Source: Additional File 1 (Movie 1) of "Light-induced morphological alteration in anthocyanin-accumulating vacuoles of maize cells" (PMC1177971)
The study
The authors ask whether light affects anthocyanin pigmentation in maize beyond switching on the pigment pathway. They compare dark- and light-grown cultured maize cells (Black Mexican Sweet) that make anthocyanin constitutively, and also look at pigmented floral tissue.

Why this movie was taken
To follow pigmented cells in intact plant tissue. It shows epidermal cells of a lemma (a bract of the floret) from the tassel of a B-I Pl maize plant, which over-accumulates anthocyanins (one figure legend instead says B-I/B-Peru). The inner lemma is normally shielded from light; here the microscope lamp is the light exposure. Single-panel colour DIC, no dye or fluorescent marker: red to purple is the natural anthocyanin. The paper calls the large dark central body an anthocyanin-containing vacuolar inclusion. Images were taken every 4 s; the printed clock runs from 0 to about 7 min 8 s. Many file frames are repeats. The scale bar label is hard to read; the related figure's bar is 10 µm.

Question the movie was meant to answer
What happens, if anything, to the shape and distribution of the anthocyanin-containing structures while the cells are under microscope light?

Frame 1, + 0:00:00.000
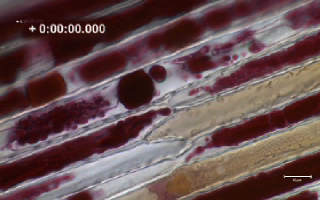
These are long epidermal cells of a maize lemma, lying side by side within their walls. In maize generally, B and Pl regulators switch on the anthocyanin genes. Enzymes associated with the endoplasmic reticulum make the pigment in the cytoplasm, and transporters help load it into the vacuole, where acidity favours its coloured form. Because the pigment is its own marker, its shape and intensity show where it is stored and how concentrated it is. The pathway is already strongly active, so the experiment asks whether lamp light on this normally shaded tissue changes how existing pigment is packaged over minutes.

At the start, neighbouring cells store it very differently. Some are nearly filled with pigment, probably in a large central vacuole. One holds a dense, rounded inclusion beside a smaller body, with a grape-like cluster of small pigmented bodies farther along the same file. Toward the other end, separate droplets, elongated bodies and ring-like profiles lie in pale surroundings, suggesting pigment divided among many compartments. Whether that pale space is cytoplasm or unpigmented vacuole cannot be settled here. A few cells lack obvious anthocyanin; their granular or clear contents could reflect cell differences or damage. This single frame cannot show whether the bodies are fusing, dividing or stable.

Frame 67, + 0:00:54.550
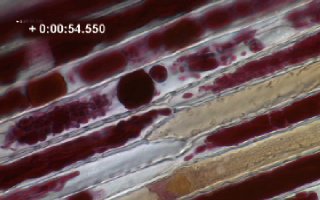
The cells are alive and actively moving their pigment compartments. Within a minute the small anthocyanin bodies shift and change shape, while the large inclusion and its smaller neighbour barely move. Beyond them, thin pigmented strands give way to a loose group of small rounded bodies. In the adjacent file, a body near the tip of the pigmented mass moves toward the end wall and becomes an isolated oval. In another cell, the tapering tail resolves into separate beads, while a droplet beside the main mass is no longer distinguishable, through either fusion or overlap.

Movement over seconds, differing between neighbouring bodies, fits cytoplasmic streaming, which in plant cells is generally driven by myosin on actin. Streaming could also stretch soft, membrane-bound compartments, which would then round up, but neither membranes nor actin are visible here. Anthocyanin colour stays similar, so this is rearrangement rather than evident new synthesis. Motion is present from the earliest seconds, so light cannot yet be called its cause.

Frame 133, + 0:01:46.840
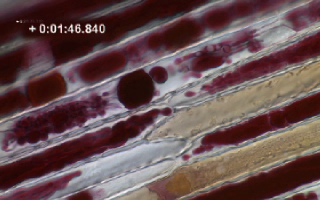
The cells keep reshuffling their small anthocyanin compartments, while the large inclusion and its companion stay put and keep their size and shape. Beyond them, the elongated body becomes a smoother oval, and the small droplets that trailed from its far end draw in until only one is clear against its edge. That could be docking or fusion, but overlap in depth would look the same. Beside it, a row of ring-like profiles with pale centres becomes distinct. These are probably unpigmented compartments wrapped by thin pigmented layers, or vesicles with pigment at their rim.

A small body now stands apart from the grape-like cluster, with faint strands crossing the gap to the inclusion, probably cytoplasmic strands that could carry such bodies. The beaded tail in another cell partly regroups near its main mass, so separation there is not one-way. Granules in the unpigmented tan cells hardly move, favouring inactive or damaged cells. Overall the pigment is still being rearranged, with no clear net spreading that could be credited to light.

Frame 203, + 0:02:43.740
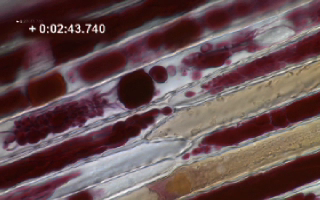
The cells keep remodelling their small anthocyanin compartments, and some soft ones relax into rounder shapes. Near the inclusion's companion, flattened pigmented bodies give way within about 30 seconds to a rounded, pale-centred one, which then persists. Rounding fits membrane tension acting on a fluid-filled compartment, though fusion or a body turning into focus could also contribute. The row of ring-like profiles breaks up, leaving one distinct ring beside thin pigmented strands. Toward the far end of that cell, pigment moves off the edge of a clear compartment, revealing it as a smooth oval, possibly an unpigmented vacuole; its visible size hardly changes.

In the adjacent file, a fine thread briefly links the "isolated" oval to the main mass, so it may be tethered by a membrane tubule or cytoplasmic strand. The other cell's tail keeps its end bead apart, while the part that regrouped stays together beside the main mass, with only a small extra body showing there. The large inclusion and its companion remain stable, so streaming and reshaping continue without evident pigment release or a demonstrated light effect.

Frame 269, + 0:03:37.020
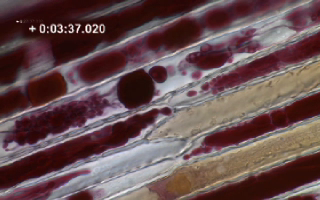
The cells keep their small anthocyanin compartments mobile, and one now shows a sustained directional change. In a pale-filled cell, the pigmented tongue advances along the cell by roughly a quarter of the large inclusion's width, moving more in the second half of the interval. This could be streaming cytoplasm pulling a soft compartment forward, or the compartment itself extending.

Around the elongated body, rounded, pale-rimmed bodies gather at the end facing the inclusion, and nearby strands give way to small round bodies. The clear oval compartment beyond keeps its size and outline, so the rearrangement passes it by. In the adjacent file, a bead separates between the tip of the mass and the isolated oval, whereas the other cell's tail beads draw closer into a chain. Beading and regrouping therefore run in both directions at once.

The grape-like cluster only jostles, without clear coalescence. The large inclusion stays intact, so any light-driven merging into large bodies is not evident yet.

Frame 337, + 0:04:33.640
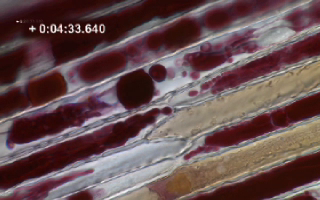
Many small anthocyanin bodies in the grape-like cluster abruptly coalesce into one nearly continuous mass. They are still separate at 4:29, when colour fringes from fast movement appear only at the cluster's tip away from the large inclusion. Four seconds later most of their boundaries are gone and the lumpy outline is smooth, especially at that end. A few bodies remain at the near end, drawn into points, and fringes there suggest this part was still moving during capture.

So sudden a change fits a cascade of membrane fusion or membrane rupture, either of which would let separate pigment pools join. Because the tip moves first and the near end lags, the cascade may have run along the cluster. Pigment stays confined rather than flooding the pale space, which argues against wholesale leakage, but sudden compaction or local damage remains possible.

The large inclusion and its companion hold their shape, and neighbouring cells continue only modest reshaping: the tail beads join into a strand and the advancing tongue nearly stalls. This is the first clear large-scale merging, but without a dark control, its timing alone cannot show that light triggered it.

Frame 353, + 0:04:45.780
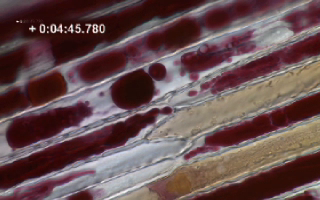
The newly merged cluster pulls itself into one compact, sausage-shaped mass. Its pointed strands toward the large inclusion withdraw within about 8 seconds, leaving a few tiny beads in the gap, while its far end becomes broad and rounded. Retraction, rounding and beading fit surface or membrane tension acting on a fluid compartment after fusion. The cluster's colour fringes fade over the same period, so the fastest movement is probably ending. Small knobs persist at the near end, so fusion looks incomplete.

The large inclusion, stable until now, bulges toward the cluster and becomes wider along the cell, first with an angular shoulder and then a smooth outline. It may have absorbed nearby pigment, or been released or pulled as the strands broke; flattening could also enlarge its profile. Its companion stays separate.

Farther along, the elongated body and its pale-rimmed neighbours become more continuous, possibly by fusion. Pigment remains confined, but local damage is still possible, and neighbouring cells change little.

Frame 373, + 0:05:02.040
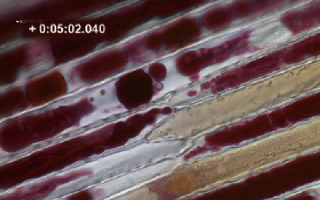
The merged cluster now spreads instead of tightening: its rounded far end pushes steadily away from the large inclusion until it reaches the limit of the imaged area at about 5:00, while its near end barely moves. Its anthocyanin looks paler and small light spots show inside, so the same pigment may be diluted by water entry or spread through a thinner layer. Incomplete fusion could leave those spots as trapped unpigmented compartments.

The large inclusion does the opposite, drawing in its bulge and returning almost to its earlier width. That reversal weakens my earlier suggestion that it absorbed nearby pigment; transient deformation, then elastic or tension-driven recovery, fits better. A small pale-centred vesicle becomes distinct beside it.

On the other side, the elongated body gains a smooth, rounded front by 4:54 as its ragged end and adjoining droplets consolidate, probably by fusion. Neighbouring files hardly change, so this is a local response within one cell. Light remains a possible trigger, as does damage.

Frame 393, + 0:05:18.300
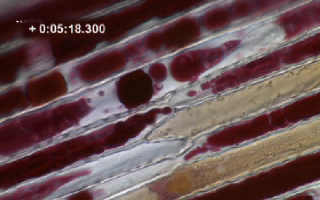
The elongated anthocyanin body now repeats, more gradually, what the grape-like cluster did: it draws its pigment into one rounding mass. Its blunt front swells and advances toward the inclusion's companion, while its ragged tail gathers and, mostly after 5:10, narrows toward a point that still reaches the clear compartment. A side droplet sinks into the front by about 5:10, leaving only a small knob, which fits fusion, though overlap remains possible. Membrane tension driving fluid from a thin tail into a wider bulb would explain these linked changes. Pale spots persist inside, probably trapped or overlying vesicles.

The clear compartment stretches toward the retreating tail, suggesting that the two are attached. Its far side also starts to shift, with the pigmented mass beyond following toward the inclusion by about a sixth of the inclusion's width. Much of the cell's content is therefore beginning to move the same way, as bulk flow or a shared pull would produce. The merged cluster fills its end of the imaged cell and continues to pale.

The inclusion and companion stay separate, with little change. Neighbouring cells barely change, so consolidation remains local, and uniform lamp light alone does not explain that.

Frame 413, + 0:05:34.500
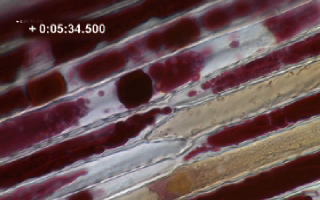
The elongated anthocyanin body snaps free of its tail and drives into the inclusion's companion. The tail thins to a sharp point at 5:22. By 5:26 it has broken, leaving a spindle-shaped fragment with a fine thread toward the clear compartment. The main body shortens abruptly, while the fragment rounds up by 5:34. This sequence fits a stretched, membrane-bound neck pinching off and the two parts relaxing under tension.

The body's front reaches the companion between 5:26 and 5:30 and then overlaps part of its outline. The companion survives as a lobe at 5:34, so this could be docking, early fusion or simple overlap. The nearby pale-centred vesicle is partly covered but can still be seen.

The merged cluster's near end turns lumpy again, perhaps from incomplete mixing. At the cell's other end, the pigmented mass moves faster toward the inclusion, covering nearly a third of the inclusion's width. It moves the same way as the elongated body, which supports bulk flow along the cell. The large inclusion stays intact. A neighbouring cell's tongue draws back slightly, but adjoining files otherwise change little, so the major remodelling remains local.

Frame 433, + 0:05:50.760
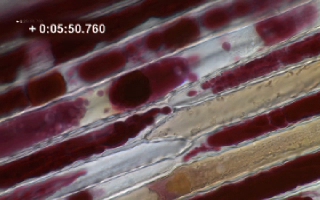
The large inclusion and the elongated anthocyanin body now lie within one smooth outline, which suggests that their compartments have begun to join. The companion's lobe is lost from view by about 5:42, through fusion or because the body covers it. The notch against the inclusion then closes by 5:46. Between 5:46 and 5:50 the inclusion's far side bulges outward and a paler pigmented margin appears around its dark core, while the core's edge facing the body draws inward by roughly a tenth of its radius.

The simplest reading is that the inclusion sat inside a tightly fitting vacuole, and fusion let the body's more dilute pigment solution flow around it. The core keeps its own edge, so most of its anthocyanin is probably bound or condensed rather than freely dissolved. Its outer layer may nevertheless be shedding pigment into the margin, and the body sliding over the inclusion remains possible.

The pale space beyond turns yellowish only at 5:50; leakage is possible, but rapid movement during colour capture could also tint it. At the cell's other end, pigment keeps advancing inward behind a smoother front, while adjoining files barely change.

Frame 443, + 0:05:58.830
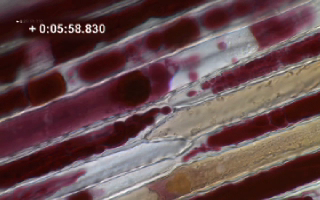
The cell now joins its two main anthocyanin pools into one. By 5:54 pigment fills the pale gap between the merged cluster and the large inclusion, though the cluster's near edge still shows faintly; by 5:58 that edge is gone and the gap is nearly as dark as the cluster. Meanwhile the elongated body drains: its end away from the inclusion retreats, leaving pale vesicles and droplets behind, and that side of the cell loses roughly a quarter of its pigment. The cluster's own depth of colour hardly changes. Fluid from the body therefore probably passed the inclusion and crossed the gap, with the yellowish tint at 5:50 as its first trace.

So sudden a joining fits fusion between the compartments, perhaps including a clear vacuole between them. Rupture into cytoplasm is possible, but the colour stays reddish-purple, as expected in acidic sap, and pigment does not flood the clear space beyond the elongated body.

The dark core shrinks and its edge softens, mostly after 5:54, so some of its condensed pigment may be dispersing, though deformation or tilting could contribute. Pigment at the cell's other end creeps further inward. Neighbouring cells hardly change, keeping light's role unproven and local damage possible.

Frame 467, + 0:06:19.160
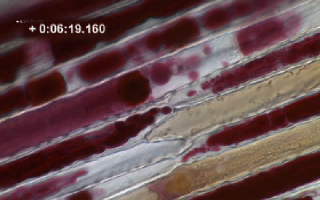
The elongated anthocyanin body finishes draining, leaving a single sphere beside the core. Between 5:58 and 6:02 its broad base withdraws, opening a clear gap, and the sphere stays stable after 6:06. It sits where the companion was before the body arrived and is nearly as dark, though almost a fifth wider than at 5:26. It is therefore most likely the companion exposed again, swollen or with some of the body's pigment added, so the earlier joining was partly overlap. A remnant pinched off and rounded by membrane tension remains possible. Faint pink in the gap could be a thin pigmented layer or slight leakage.

The dark core keeps shrinking and its centre becomes lighter, while its edge sharpens only a little. Its side facing the gap now lies about a fifth closer to the centre than at the start. Some outer pigment has probably dissolved or peeled into the pool, although tilting could contribute. The pool beside it becomes more even, consistent with mixing.

At the cell's other end, the pigmented mass moves inward as a unit by about half the inclusion's width: its front advances, its rear retreats, and two nearby droplets travel with it. That suggests bulk flow or pulling rather than simple swelling. Neighbouring cells remain nearly unchanged.

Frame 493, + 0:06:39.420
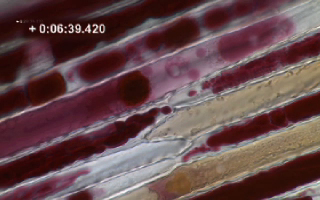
The round anthocyanin body suddenly empties into the pale space around it. It holds its shape until 6:27; by 6:31 its outline is gone, leaving a faint shadow, and the space is pink almost to the walls, becoming more even by 6:35. The pigment lost from the sphere roughly matches the pigment gained around it, so this body alone can account for the sudden tint. A spread this fast and wide fits fusion with a large clear vacuole, whose sap dilutes the pigment. Rupture into the cytoplasm remains possible: the mauve tint is too pale to judge pH. Ring-like vesicles with pale centres, already visible beside the sphere, now stand out, and several droplets keep their edges, so not every compartment has opened.

The dark core changes little, and the pool on its far side remains much more concentrated, so a barrier probably still separates them. At the cell's other end, the pigmented mass continues its inward advance, moving faster after 6:27, with a rounder front and paler colour, suggesting a fluid compartment under changing tension. Neighbouring cells remain almost unchanged, so a light-specific cause is still unproven and failing membranes remain plausible.

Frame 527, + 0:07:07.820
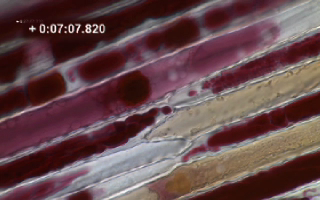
The cell is losing the boundary between its last concentrated anthocyanin mass and the newly pigmented space around it. The mass slides further toward the core, with its rear following, while its rounded front blurs and flattens, mostly by 6:51. By 7:07 the edge is only a faint curve, and the space between it and the core is deeper pink and more even. The small droplet near the mass is gone by about 6:43, another beside the wall vanishes within the four seconds before 6:51, and the last one ahead of the front fades by about 7:00. The ring-like vesicles fade to small pale spots. Together this fits pigment compartments opening into, or being overrun by, one large vacuole, whose sap dilutes them.

The core persists, clearly smaller than at the start but steady now, so its remaining anthocyanin is still condensed. A slightly darker patch appears on its far side after 6:55, perhaps shed pigment or overlap. With tints on its two sides converging, the barrier I proposed is less certain.

Over seven minutes, this cell went from many pigment bodies to nearly continuous pigment around one core. Neighbours kept their separate compartments under the same lamp, so light may trigger this, but so might damage.

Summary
Maize lemma epidermal cells store anthocyanin in compartments ranging from small droplets to pigment masses that nearly fill the cell. B and Pl regulators are known to drive its synthesis; here the pigment marks its own storage.

For over four minutes, small bodies moved, beaded and regrouped, fitting cytoplasmic streaming and soft membranes under tension, while the large inclusion stayed stable. One cell then reorganised in steps. Between 4:29 and 4:33, its grape-like cluster coalesced. From 5:02 to 5:34, the elongated body consolidated and shed its tail. By 5:50 it shared an outline with the inclusion, and by 5:58 its pigment had crossed to join the cluster's in one pool. A sphere left at 6:02, probably the inclusion's old companion, emptied by 6:31. From about 5:00 a pigmented mass at the far end also slid steadily toward the inclusion. By 7:07, paler pigment surrounded a smaller dark core and filled much of the visible cell.

Fusion into a large vacuole, diluting the pigment, is the simplest explanation, but no membrane is visible and rupture remains possible. Neighbouring cells changed only modestly.

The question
The movie partly answers it. Under the lamp, one cell's anthocyanin bodies merged, and their pigment spread into a nearly continuous pool around the inclusion. Compare 0:00 and 3:37 (separate bodies), 5:02 (merged cluster), 5:58 (joined pools) and 7:07 (spread pigment). The inclusion deformed, then mainly between 5:42 and 6:20 lost about an eighth of its width and became slightly lighter. Some of its pigment probably dispersed, but a distinct core remained.

So structures clearly can change shape and distribution during illumination. In maize cell cultures, light is reported to affect inclusion formation, probably by promoting vesicle fusion and letting anthocyanin spread into the vacuolar sap (PMC1781452), which this sequence resembles. That light causes it here is not shown: there is no dark control, the large change came after four minutes, and neighbours under the same lamp kept separate compartments. Heating, dissection damage or failing membranes could produce the same sequence.

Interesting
1. Coalescence began in the cluster, then involved other compartments of the same cell over about two and a half minutes, with most contents moving the same way along the cell. A cell-wide trigger, such as calcium, swelling, bulk flow or membrane failure, could link these steps. I am confident of the order, not the cause. Tonoplast and calcium reporters, viability dyes, dark controls and single-cell illumination would test it.

2. The dark core shrank while pigment flowed past it, then held a steady edge although its surroundings were dilute. An outer layer may have dissolved from a condensed centre, or the core may still be enclosed by membrane. In other plants both membrane-bound anthocyanin bodies and membrane-free inclusions are known (PMC5387179). Persistence is clear; the mechanism is a guess. Electron microscopy, microspectroscopy and gentle pH or osmotic changes could distinguish these.

3. A neighbouring cell's pigment tail broke into beads within the first two minutes, drew into a chain by 3:37 and then stayed a continuous strand. It may be a membrane tubule close to a tension-driven pearling threshold, or separate vesicles carried by streaming. One cycle of reversible rearrangement is fairly certain; continuity is not. Tonoplast labelling with three-dimensional imaging, plus actin or myosin inhibitors, would help.

